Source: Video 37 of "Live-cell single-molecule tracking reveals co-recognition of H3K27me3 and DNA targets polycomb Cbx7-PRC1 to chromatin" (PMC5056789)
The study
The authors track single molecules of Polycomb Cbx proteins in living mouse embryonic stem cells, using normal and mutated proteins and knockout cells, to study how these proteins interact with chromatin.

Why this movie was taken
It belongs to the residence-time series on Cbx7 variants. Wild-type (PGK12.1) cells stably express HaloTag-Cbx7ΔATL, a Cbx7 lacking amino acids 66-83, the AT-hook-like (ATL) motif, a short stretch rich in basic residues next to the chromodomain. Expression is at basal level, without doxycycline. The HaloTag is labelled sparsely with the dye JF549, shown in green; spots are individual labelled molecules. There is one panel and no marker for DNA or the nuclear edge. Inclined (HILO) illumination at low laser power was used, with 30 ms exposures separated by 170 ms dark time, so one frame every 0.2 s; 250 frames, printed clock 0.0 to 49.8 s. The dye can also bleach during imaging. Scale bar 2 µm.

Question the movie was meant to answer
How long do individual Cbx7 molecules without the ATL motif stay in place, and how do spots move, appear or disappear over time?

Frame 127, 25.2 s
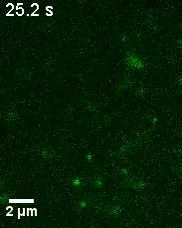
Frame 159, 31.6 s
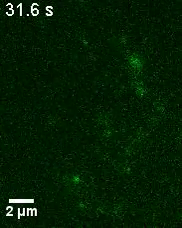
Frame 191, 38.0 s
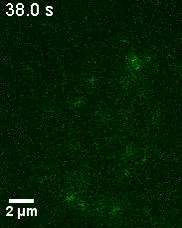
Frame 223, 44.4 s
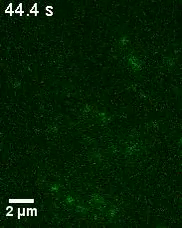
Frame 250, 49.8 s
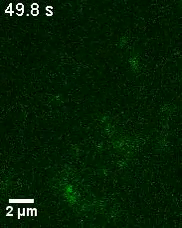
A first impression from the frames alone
Paired docking sites: B is touched at least twice before a long hold, and A is seen one exposure before B's capture and again 10 s later. Seen: B shows a spot at 29.8 s and again at 32.6 s (positions agree within about 0.2 µm by eye), is empty in shown frames such as 31.2 and 34.0 s, then is occupied from 37.0 s to the end. At 36.8 s, one exposure before that capture, a compact spot sits about 0.6-0.7 µm away at A. The companion that joins B from about 47 s (48.2 and 49.8 s) is within about 0.2 µm of A. The notes treat the 32.6 s visit and the late companion separately and do not connect the 29.8 and 36.8 s spots. Inference: two neighbouring chromatin positions may be sampled repeatedly, with a short contact at A followed by a hop to a productive contact at B. Failed visits before a long hold at one address would suggest a pre-marked site, perhaps an H3K27me3-rich locus still readable without the ATL motif. Chance is a real alternative, because this part of the field is crowded.

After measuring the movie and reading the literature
Apparent revisited docking sites fit chance encounters
Two faint single-frame flashes fall near the spot where a Polycomb molecule later settles for at least 13 seconds, but only 1 of 12 such long-held spots in this movie shows this, and random passers-by would give at least one such case about two times in three.

The idea is that Cbx7 lacking its ATL motif tests one chromatin address repeatedly before staying, and reaches it from a neighbouring address. The decisive count goes against it: in this movie 12 long holds had 2 earlier visits within 0.3 µm where local density predicts 5.4, and only one hold, B itself, had two. Chance alone gives at least one such hold in 68% of draws.

What is seen. B is held from 37.0 s to the end, at least 13 s, ordinary against the paper's 5.8 s stable mean with tails to about 40 s. Before that B is dark except for a clear but broad spot in frame 164 and a faint smear in frame 150, 0.27 and 0.30 µm from B raw, 0.17 and 0.22 µm after removing about 1 px of drift. They are compatible with B but do not prove the same site. One exposure before capture a compact spot sits at A, 0.79 µm away; the late companion is 0.19 µm from it raw, 0.29 µm corrected. The A zone is often visited, and in frame 187, with B filled, another diffuse spot lies about 0.3 µm from A. If the molecule at A did go to B, its step implies about 0.8 µm²/s, within the range of published diffusing states.

What was tested. The revisit count against local density was repeated with drift-corrected fits (3 against 5.1), and the counter recovered injected visits. Against my reading: B alone is mildly unusual, frames 150 and 164 agree with each other, and four of five other movies show real excess of pre-visits (wild type 9/1.1, F11A 9/3.2, ATLm 15/6.5, ΔCD-ATL 22/8.9; ΔCD 0/1.7). That excess occurs in two chromodomain-altered proteins, and pooled visits are also in excess after holds (56 against 35.6), so it does not indicate reading of H3K27me3 before capture. A dim persistent emitter may explain wild type but not the others, whose excess remains unexplained. With one movie each, I make no claim about variants.

What is untested. Molecule identity, the locus and its chromatin state cannot be read from an unmarked single channel.

The source paper pools dwell times; I found no returns to an address in the passages, figures or supplements opened. The nearest known result, PMC5970213, infers repeated non-specific contacts before stable Cbx7 binding. Conclusion: chance encounters with normal diffusive arrival, about 80% likely; paired or pre-marked docking sites are not shown.

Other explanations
Main alternatives to chance, which with it sum to 100%:
1. Repeated sampling of one pre-marked locus (about 8%). FOR: positions compatible within error; pre-visit excess in wild type, F11A, ATLm and ΔCD-ATL (Poisson P 0.006 or less each). AGAINST: no excess in this movie; excess in the F11A mutant and in ΔCD-ATL, which lacks the chromodomain, so it does not point to H3K27me3 reading; ΔCD shows none (0 of 8 holds).
2. A specific hop from site A to site B (about 5%). FOR: adjacent frames, A empty in 186, similar width and counts. AGAINST: single dyes look alike; another spot lies near A in frame 187 with B filled.
3. One dim molecule flickering in and out of focus at B (about 7%). FOR: broad, weak touches. AGAINST: B's aperture is at background in nearly all frames 120-185.
Within the chance reading, the frame-185 molecule may simply have diffused to B (about even odds). FOR: neighbours one frame before holds, 12 against 5.6 in six movies, 3 against 1.4 here. AGAINST a capture-specific meaning: neighbours just after holds, 11 against 6.7.
For the other movies' excess, a persistent dim emitter was tested: residual signal before visited holds is 21% of hold brightness in wild type, but about zero in F11A, ATLm and ΔCD-ATL. So flicker may explain wild type and does not explain the rest, which stay unexplained.

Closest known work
PMC5970213 (opened, passages), the nearest: same laboratory and imaging; Cbx7 makes transient, non-specific chromatin contacts before reaching a specific site, search time about 60 s. Same: short contacts before a long one. Differs: inferred from kinetics for a molecule, not visits by several molecules to one address. Left as new: only the claim of repeat visits to one address, which fails here.
PMC7873255 (opened, passages): PRC1 tracking in mouse ES cells, low target occupancy, CBX7 stable binding limited by bleaching; no revisited single addresses in the passages read.
PMC10575952 (opened, passages): compact exploration by p53; its introduction cites guided exploration for Cbx2. Similar idea of local return; different protein and measure.
PMC4095940 (opened, abstract passage only): P-TEFb oversamples its surroundings; different protein, within trajectories.
Five searches showed no report of this specific claim.

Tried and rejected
1. Refuting by raw position alone (0.27-0.30 µm from B): dropped, because drift correction gives 0.17-0.22 µm.
2. 'Long holds follow short visits' as a rule: rejected for this movie (2 against 5.4; 3 against 5.1 drift-corrected; one run with a slightly different site centre gave 1 against 5.4). It is not rejected elsewhere: six movies pooled give 57 against 26.8.
3. Is the excess specific to 'before'? Pooled after-hold visits are 56 against 35.6, so mostly not; wild type is the exception (9 before against 1.1; 0 after against 1.5), on 8 holds.
4. Split or flickering emitters as the general cause of the other movies' excess: supported only for wild type.
5. Brightness as proof of A-to-B identity: rejected, single dyes look alike.
6. Drift as the maker of the A-to-B step: rejected, about 1 px against 9.9 px.
Not possible here: identifying the molecule, chromatin mark or locus.

